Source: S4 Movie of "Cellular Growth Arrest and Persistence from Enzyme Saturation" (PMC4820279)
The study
The authors model how the balance between making and consuming a metabolite affects cell growth, and test the models in Escherichia coli fed lactose as sole carbon source, at population and single-cell level.

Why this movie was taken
It is one of four time-lapses at different constant lactose concentrations (0.1, 1, 2 and 50 mg/ml); this is 50 mg/ml. Cells are E. coli B REL606 lacI− with a chromosomal PlacO1-GFP reporter, expressed constitutively in this strain. They were acclimatised to the same lactose beforehand, then grown at 37°C in a microfluidic chamber with constant flow of fresh medium and air. Single-panel composite: bright field is shown as blue, GFP as green, the red fluorescence channel as red. The authors read lower GFP as faster growth. Propidium iodide (red, dead cells) was perfused only at the end of experiments; whether this file includes that step is unsure. Large dark spots are silicone supports. 100x objective; images every 2 min; 314 frames (about 10.4 h if none were skipped). No printed clock or scale bar.

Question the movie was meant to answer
How do individual cells grow at this lactose concentration, and how does GFP brightness compare between cells and over time?

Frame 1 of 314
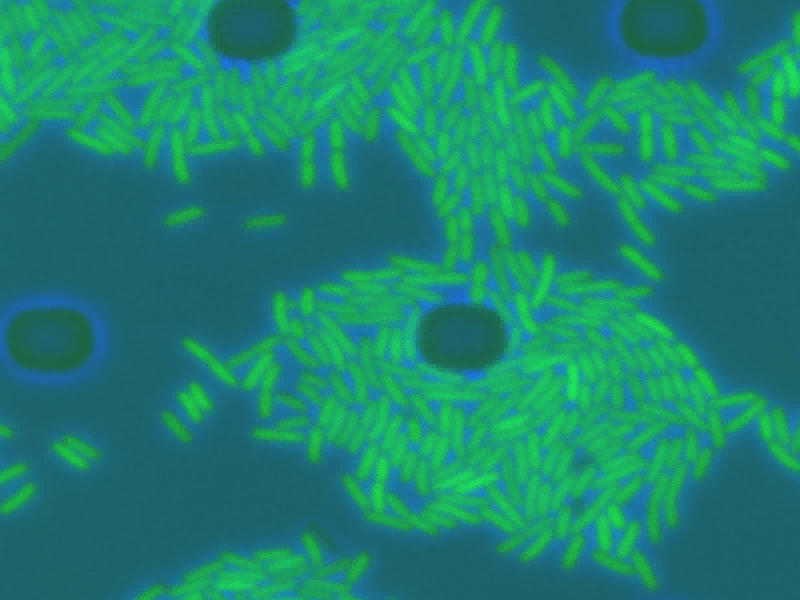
These E. coli live on lactose alone. LacY permease brings lactose in along with protons, and β-galactosidase splits it into glucose and galactose, which feed glycolysis and growth. Without the LacI repressor, the cells make these proteins whether or not lactose is present, so uptake is not held back by repression. At 50 mg/ml, the highest dose in the series, the experiment probes whether downstream metabolism can consume what import and cleavage supply. If it cannot, sugars or their phosphorylated products could build up and slow growth, and heavy proton entry is another possible burden. PlacO1 is likewise unrepressed, and a stable GFP is diluted as cells enlarge and divide, so a dimmer cell is read as a faster grower, provided synthesis is similar.

The population is already established, with rods packed in a single layer around the silicone supports and a few singles and side-by-side pairs in open space. Essentially all cells express GFP, with modest differences: the two isolated rods are dimmer than many packed cells, though neighbours' stray light brightens crowded areas. Short rods and a long pair joined end to end suggest recent division. No propidium iodide-like signal appears, but without the dye this cannot exclude death. Growth rates need later frames.

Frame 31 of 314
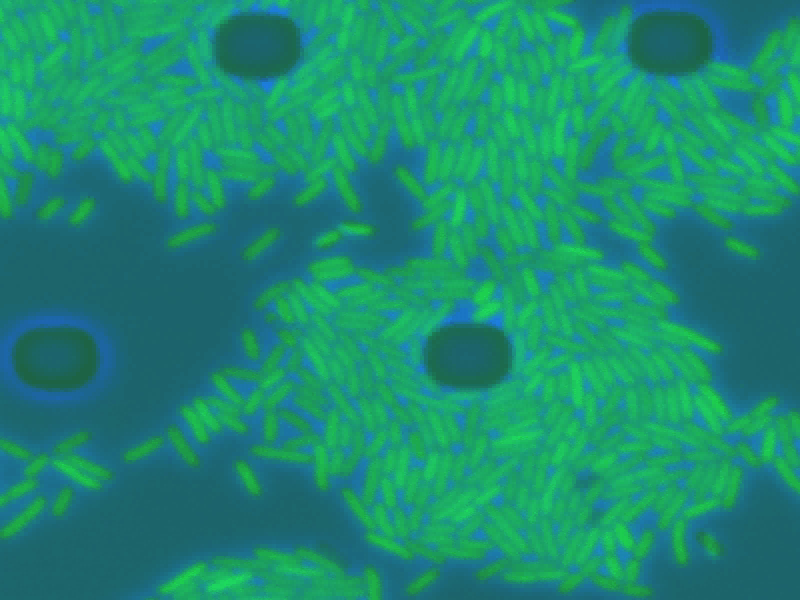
Over this hour the E. coli grow slowly and unevenly on 50 mg/ml lactose. Packed cells spread in the plane at roughly 0.18 per hour, a doubling time near 4 h if that spread is all growth, and the layer fills in around the upper supports and nearly closes the gap to the central cluster.

Single cells show that this is real elongation. The brightest rod, just right of and below the central support, lengthens by about a fifth while its GFP signal falls by about 15%, much as dilution predicts. A bright rod below the support divides after about 45 minutes. The dimmer isolated rod at the left lengthens by about a quarter without dividing, while the still dimmer rod beside it barely changes. So bright cells can grow and divide here, and brightness alone does not rank these few cells by growth.

Not all the extra cells need be births. Some singles appear abruptly in open space, probably carried by the medium or shed from neighbouring groups.

GFP stays broadly similar across the population, as expected if synthesis and dilution are near balance. The frames cannot tell whether sugar or phosphate build-up, proton entry or osmotic load restrains growth. A few GFP-poor patches in the central cluster persist from the start; they could be lysed cells, but without a death signal this is a guess.

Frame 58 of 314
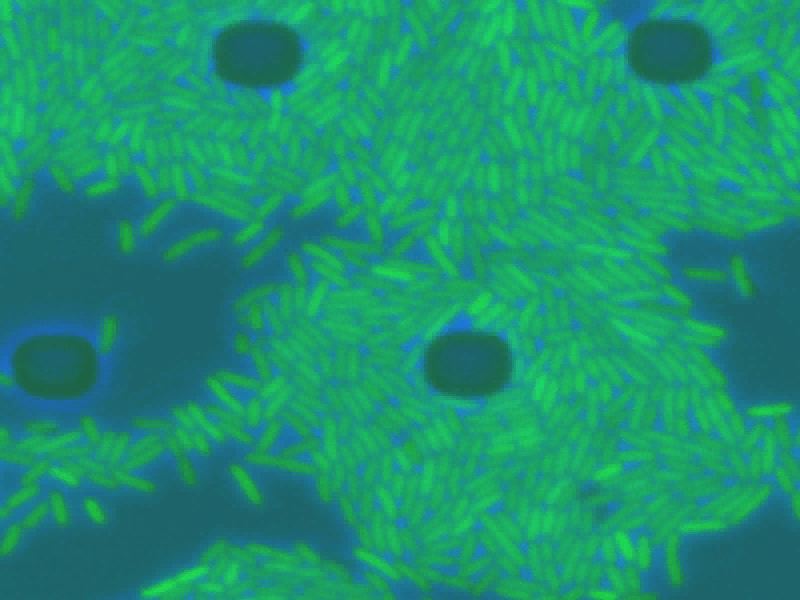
The E. coli keep adding biomass, with packed cells still spreading at about 0.17 per hour, and the upper layer joins the central cluster across most of the gap between them. Cells fill the open pocket beside the upper right support, and the sparse strand at lower left thickens into a small mat. As rods elongate in a confined layer they push neighbours into gaps, which probably drives the merging, though rods also arrive at and leave open areas, so front advance is not a clean growth rate.

Individual rods are a cleaner test, and they differ. The dim isolated rod in the upper gap lengthens by about a quarter in 54 minutes without dividing, while the dim rod beside it barely changes. The brightest rod right of the central support completes growth to about one and a half times its starting length, then pinches in the middle and separates into two around half-way through the interval, its GFP dimming as it grows. The bright pair against the central support stays undivided. Low GFP therefore does not guarantee growth, and high GFP does not rule it out, so brightness is a weak guide to growth in single cells here.

Overall GFP stays steady, as expected if synthesis keeps pace with dilution. The GFP-poor patches persist unresolved, and no widespread arrest appears.

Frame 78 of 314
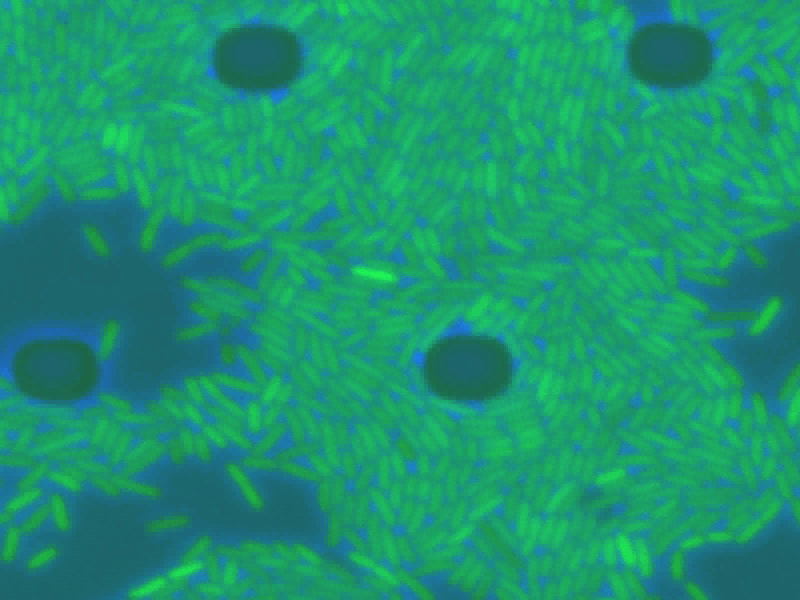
The E. coli keep filling the chamber, and the upper layer and central cluster now form one continuous sheet, while cells extend into the open areas on both sides. Packed cells still spread at about 0.15 per hour, but the rate differs between cells: over 40 minutes the rod beside the left support barely changes length, a rod in the lower gap lengthens only slightly, and the dim rod in the upper left gap reaches nearly twice its starting length without separating, so it is elongating but delaying division.

Individual physiology is diverging. A rod just above and left of the central support brightens progressively to become the brightest in view, yet stays undivided and lengthens little. GFP synthesis there probably outpaces dilution, as expected if growth has slowed more than expression, which supports the authors' reading for this cell.

Conversely, a rod or pair low in the packed sheet becomes GFP-poor within a single two-minute step, near the middle of the interval, and stays dim. Dilution by growth could not act so fast; leakage through a breached envelope is more likely, though without a death signal this is a guess. Low GFP may therefore sometimes mark damage instead of fast growth.

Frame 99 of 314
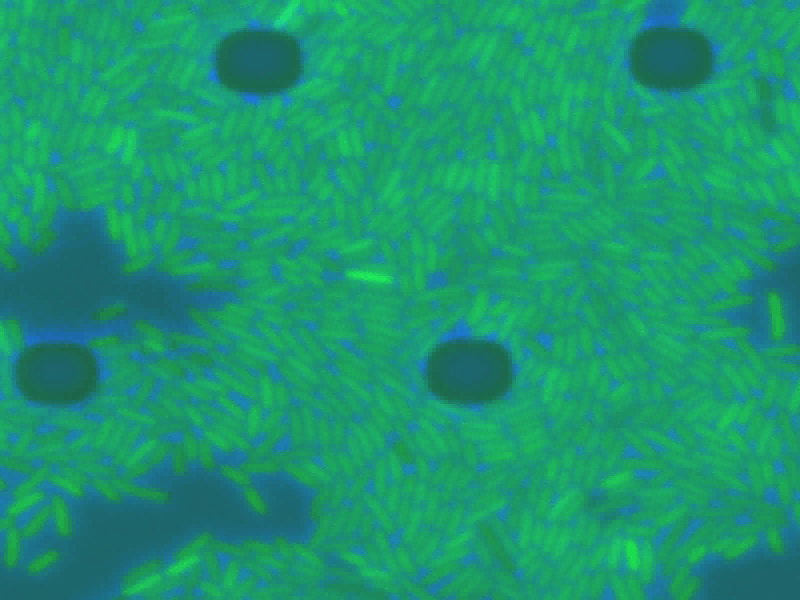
The E. coli keep gaining ground slowly, and the open pocket on the left closes from several sides. Loose rods at its edge first rearrange or disappear, probably carried off or absorbed by the sheet. A dense front then advances, filling the space beside the left support. That coherent advance suggests growth pressure within the sheet, though incoming cells could contribute.

Growth remains patchy: the lower pocket keeps nearly the same outline, and several rods at its left end hold their place and approximate length without dividing.

The brightest rod, above and left of the central support, is still undivided and barely longer, consistent with GFP retention in a nearly arrested cell that still expresses or has stopped diluting it. The suddenly dimmed rod or pair low in the sheet neither recovers GFP nor visibly enlarges. A viable cell should resynthesise GFP from the unrepressed promoter, so this strengthens the damage interpretation, without proving death. Across most of the sheet, GFP stays steady, with no sign of a collective growth arrest.

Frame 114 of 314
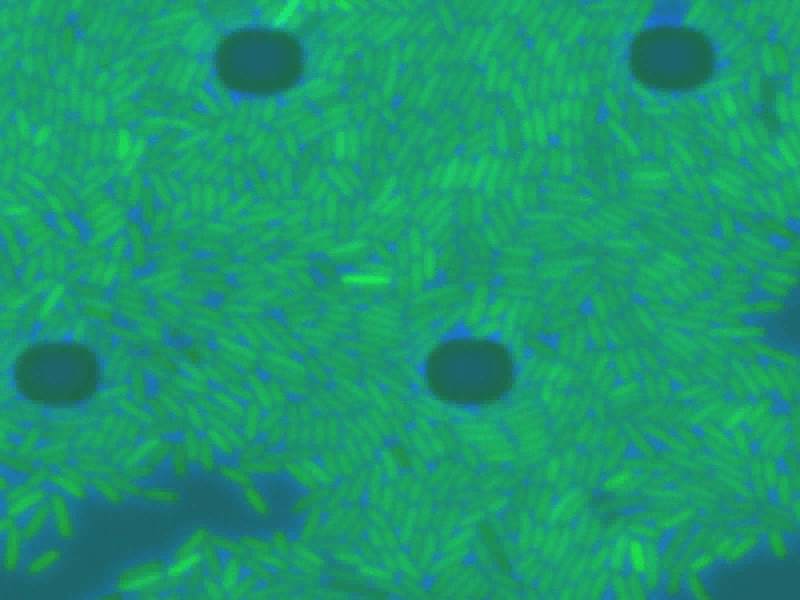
The E. coli close the left pocket completely within 30 minutes, mostly by moving into it together. Rods along its right edge first loosen and pivot, then rods enter from the left and above the left support until the gap is sealed. Even the brightest rod, well inside the sheet, shifts slightly toward the gap, as expected if many slowly elongating cells share the push. The pocket was only a few percent of the view, so small gains across the sheet could fill it without fast local growth; cells arriving from outside the view probably helped. The right pocket also shrinks.

The lower pocket narrows only slightly, and the rods at its left end remain undivided at similar length, so growth or pressure is uneven.

GFP stays broadly steady, with no clear dimming among the cells that filled the gap, so the reporter gives no sign of a growth burst. The brightest rod lengthens barely, if at all. The suddenly dimmed rod or pair still has not regained GFP, which keeps damage the likelier explanation.

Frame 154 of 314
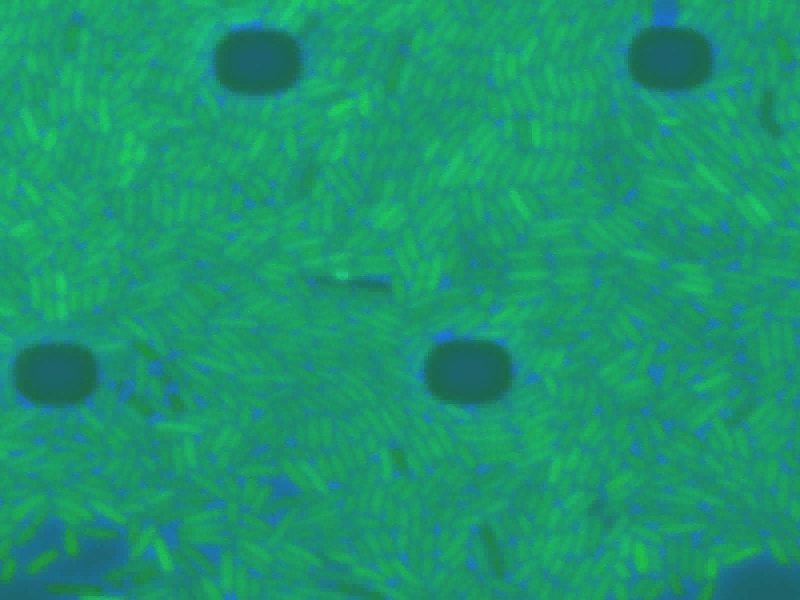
The brightest rod, the nearly arrested cell above and left of the central support, fails suddenly about 18 minutes into this 80-minute interval: it is still fully bright in one image and has lost almost all its GFP in the next, two minutes later. A small bright spot appears at its left end in the same step, probably cytoplasm forced out at the pole, and slowly fades beside the GFP-poor, rod-shaped remnant. Neither dilution nor bleaching can act that fast on one cell, so its envelope probably ruptured and released the protein. Its earlier brightening now looks like growth failing before expression did. Whether metabolic or osmotic stress caused this is unknown, and no death-dye signal confirms it.

The rest of the population fills most of its remaining space: the right pocket seals early, and rods bridge the lower pocket, splitting off a small gap that nearly fills. As these outlets close, the spread of packed cells falls from about 0.11 per hour to about 0.04. Crowding would do this, but local depletion of nutrient or oxygen could add to it.

GFP-poor rods beside the left support drift toward the lower pocket with their neighbours, as expected if growth upstream pushes the sheet. They stay dim, so they may be passive passengers. Most cells hold similar GFP, so failure remains individual, not collective.

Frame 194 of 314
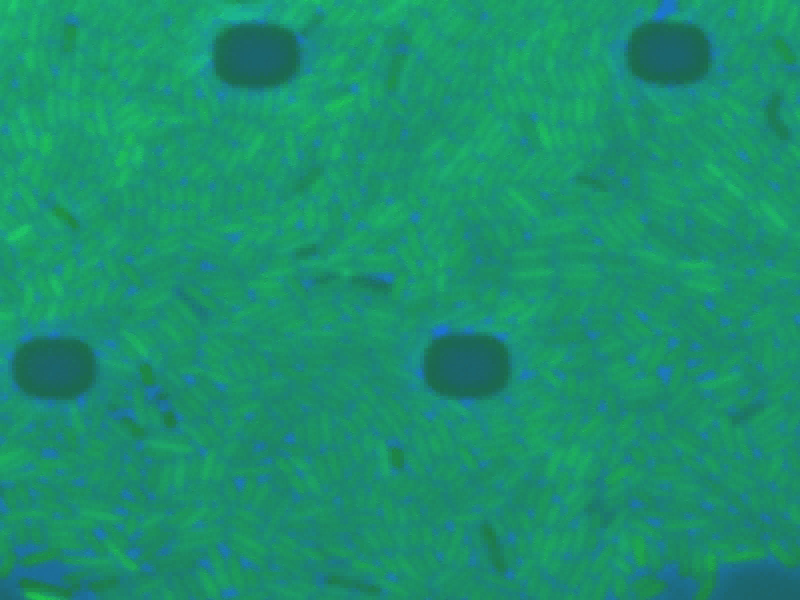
The E. coli population has almost stopped expanding, while individual cells keep failing. Packed cells now spread at only about 0.015 per hour, a tenth or less of the early rate, although fresh medium still flows; with few openings left, crowding is the simplest cause, and local depletion or lactose stress could contribute. Cells still close most of the lower-left pocket, and the small gap nearby fills early. The GFP-poor rods beside the left support are squeezed into a line without clearly enlarging, which supports passive transport by neighbours.

At least four more rods abruptly become GFP-poor: one near the right edge at the very start, one above and right of the left support about a quarter of an hour in, one near the left edge just after midway, and one beside the failed bright rod near the end. Each loses its signal within a few minutes, is surrounded by GFP-positive neighbours and does not regain GFP, so sudden leakage through a damaged envelope is likelier than dilution. None stood out as unusually bright beforehand, so prolonged GFP build-up seems not to be a required precursor. Metabolic overload is a possible cause but is untested here.

GFP signal falls by about a tenth, slightly more in the lower sheet. With so little expansion, dilution can explain only a small part; the spot beside the non-growing remnant fades too, so bleaching, focus or reduced synthesis matter more.

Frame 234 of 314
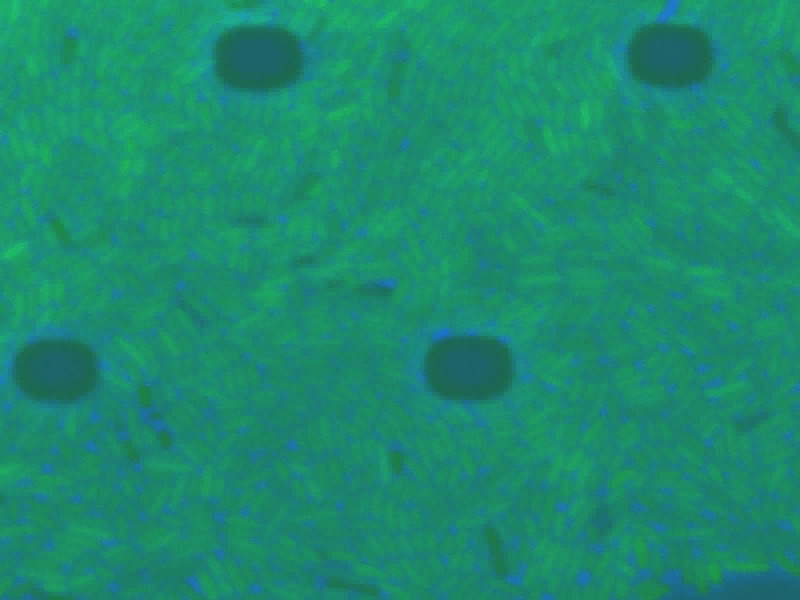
The E. coli have nearly run out of space, and the sheet shifts mainly toward its last openings while packed cells spread by only about 0.01 per hour. Loose rods leave the lower-left pocket, then cells close it over most of the interval. The GFP-poor rods beside the left support ride about half a cell length toward it, while those in the lower middle barely move. These inert cells act as passive tracers, so the pattern supports residual growth pressure finding the easiest outlet. The lower-right opening shrinks only slightly.

A rod above and left of the failed bright cell becomes GFP-poor within a few minutes in the last quarter-hour, again too fast for dilution; probably its envelope leaked. Earlier GFP-poor rods show no recovery, yet failures remain scattered.

GFP falls by a further 11-18% everywhere in the sheet, while the relative differences between cells hardly change. A decline shared so evenly, at a rate far above the expansion, does not mean faster growth; bleaching, focus or a common fall in synthesis fits better, and the non-growing remnant's spot has nearly vanished too. One bright rod at the left edge stays undivided and similar in length, still consistent with slow dilution.

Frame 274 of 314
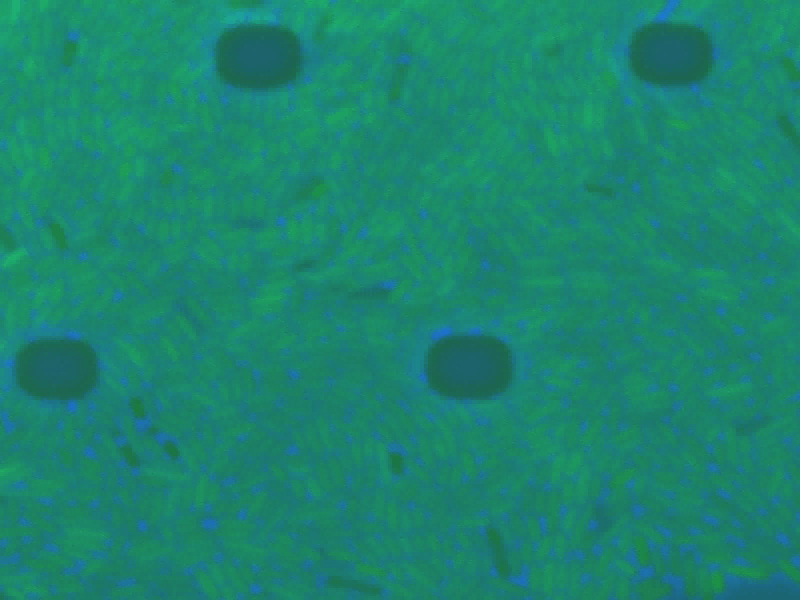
The E. coli sheet is now full and nearly static, with packed cells spreading at 0.01 per hour or less against about 0.18 at the start. GFP-poor rods again serve as passive tracers: those beside the left support rearrange and shift by less than a cell length over 80 minutes, while those in the lower middle stay put. The lower-right opening, the last outlet in view, narrows further. Lactose stress may still limit growth, but crowding and local nutrient or oxygen depletion could now do so too, making this late phase a poorer test of lactose dose.

GFP falls by another 15-19%, by much the same fraction in every part of the sheet and with relative differences between cells kept. With so little expansion, faster growth cannot be the cause; bleaching, focus drift or a shared fall in synthesis fit better.

One more GFP-poor rod appears at the left edge about midway, just above the bright rod there; it may have leaked or been pushed in from outside. The bright rod persists but is sliding out of view, so its length can no longer be judged. Failures remain isolated.

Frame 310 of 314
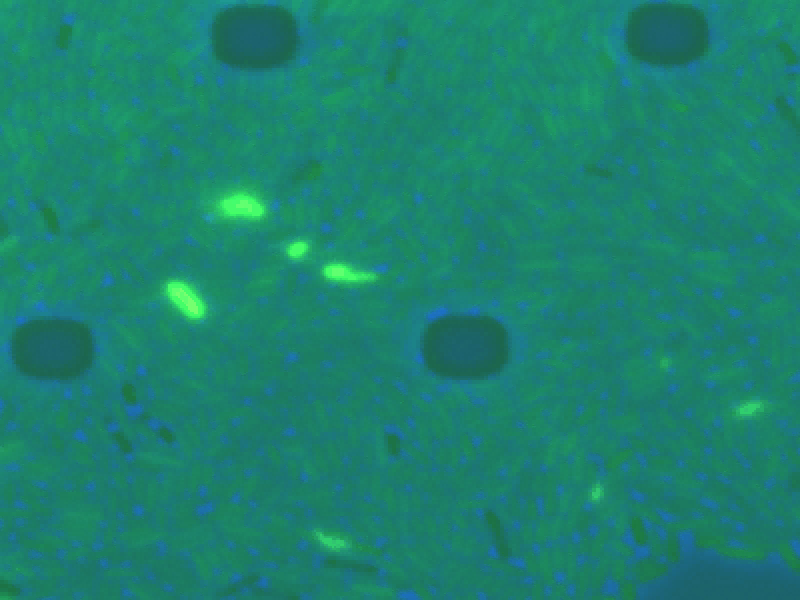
Several E. coli that had lost GFP light up intensely from about eight minutes before the end of this interval, most likely because propidium iodide now enters their breached envelopes and binds nucleic acid. The signal rises in the red and green fluorescence channels together, stronger in green but with more red than GFP-filled cells of the same brightness ever show, so a red dye with spill into the GFP channel fits; renewed GFP synthesis does not. It appears on the formerly brightest, failed rod above and left of the central support, on the rod that failed beside it, on the later failure beyond them, and on the failed rod near the left support. Weaker signals follow on the failed rod near the right edge, on a cell at the bottom, and in one patch of the central cluster that was GFP-poor from the start. This strengthens the leakage interpretation for these cells.

The older GFP-poor rods beside the left support and in the lower middle stay unlit. They may be ghosts that have lost their DNA, or a different kind of inert cell.

Another rod right of the central support loses GFP early in the interval and later shows a faint spot. Most cells stay GFP-positive and unlit, so visible damage remains individual. Some rods leave the edge of the lower-right opening, which recedes beyond what stage drift explains.

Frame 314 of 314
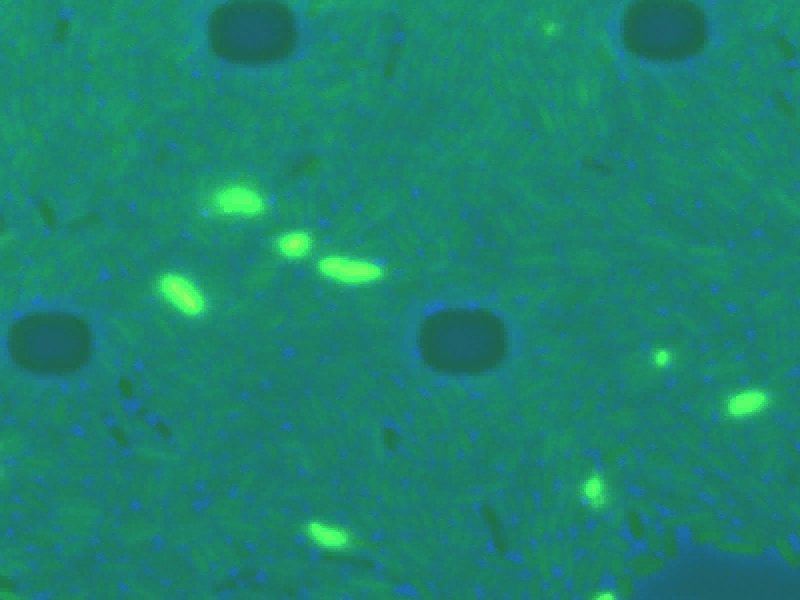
The damaged E. coli keep taking up what is most likely propidium iodide, and over these eight minutes the dye spreads through them. The failed rod near the central support, lit mainly at one end before, fills along its length, and the weaker cells toward the lower right and bottom brighten steadily. Gradual filling fits dye entering through a leaky envelope and binding more nucleic acid. The four cells between the left and central supports lit first and those farther away followed minutes later, which could reflect different permeability or uneven dye delivery through the packed sheet. Two more cells light up, faintly in the upper sheet and more strongly at the bottom edge; the frames cannot tell whether they are newly damaged or simply stained late.

Most of the older GFP-poor rods stay unlit, as expected for ghosts without DNA, but the patch of the central cluster that was GFP-poor from the start keeps brightening, so age alone does not decide. Most cells remain GFP-positive and exclude the dye, so their membranes are probably intact, though this does not show they are growing. The sheet as a whole also stops dimming and brightens slightly with the dye, which may be spill from the dye or a response to the changed medium.

Across the movie, 50 mg/ml lactose allowed slow, patchy growth that nearly stopped once the chamber filled, with scattered individual failures. Whether lactose metabolism caused those failures cannot be told from this movie.

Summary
Lactose enters these *E. coli* through LacY, and β-galactosidase splits it to fuel growth, with LacI restraint absent. GFP reflects the balance between synthesis and dilution.

From 0 to about 2.6 h, separate groups expanded and merged into a sheet, with packed cells spreading at about 0.15–0.18 per hour (doubling near 4 h). Cells arriving or leaving blur this, but single rods agree: some lengthened by a quarter per hour or divided, others barely changed. The left pocket closed by about 3.8 h, mostly by collective movement. Expansion then fell from about 0.11 to 0.04 per hour between roughly 4 and 5.1 h as the last large outlets closed, and stayed near 0.01–0.02 afterwards, so crowding or depletion could limit growth from about 5 h.

Meanwhile individuals failed. The brightest rod lost its GFP within two minutes at about 4.1 h, and scattered others followed, probably through envelope leakage. GFP across the living sheet dimmed by a similar fraction everywhere, roughly 40% between 6.4 and 10.1 h.

At 10.2–10.4 h a minority of cells lit up in both fluorescence channels, most likely with propidium iodide. Most cells stayed unlit, so damage remained individual.

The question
Partly answered. At 50 mg/ml most cells appear to grow slowly and unevenly, and a minority fail. Frames 1–114 are the best evidence, because open space still lets expansion show; few division histories can be followed.

GFP differs modestly between most cells. One rod that brightened while undivided (frames 58–122) fits high GFP marking slow growth. Other bright rods grew and divided, one near frame 24 and one near frame 45 while dimming as it lengthened; one dim rod elongated steadily and another barely did. Abrupt dimming marked probable leakage (frames 66, 123–231, 277). In single cells, GFP is therefore a weak guide to growth rate here.

The late GFP decline does not show faster growth: it runs at about 13% per hour while the sheet expands by 1–2%, so bleaching, focus or reduced synthesis must explain most of it.

In the companion movies, packed cells spread at about 0.2–0.4 per hour at 1 mg/ml and mostly 0.1–0.26 at 2 mg/ml. At 0.1 mg/ml spread also fell to near zero as cells packed, despite remaining open space. Since crowding differs between chambers, the slower growth at 50 mg/ml suggests a dose effect but does not prove one.

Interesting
1. One rod brightened while undivided, then lost its GFP within one two-minute step, with a bright spot appearing at its pole (frames 58–123), and its remnant later stained. Growth may have failed before expression and envelope integrity. The sequence is fairly certain, its cause is not. Metabolite, pH or osmotic sensors, with an osmotic control, could test it.

2. GFP-poor rods differ in staining, and age alone does not explain it. Six rods that failed between frames 123 and 277 stained, as did a patch GFP-poor from frame 1; the rod or pair that dimmed at frame 66 and one that failed at frame 179 did not. Some may have lost their DNA, others may keep intact membranes without GFP. Confidence is moderate; continuous dye with a permeant DNA stain would test it.

3. Four strongly stained cells lie close together between the left and central supports, and they lit first (frames 306–308), before cells farther away (308–311). Uneven dye delivery could explain the order; shared lineage, local conditions or chance could explain the clustering. Confidence is low; lineage tracking, spatial statistics and replicate chambers would help.

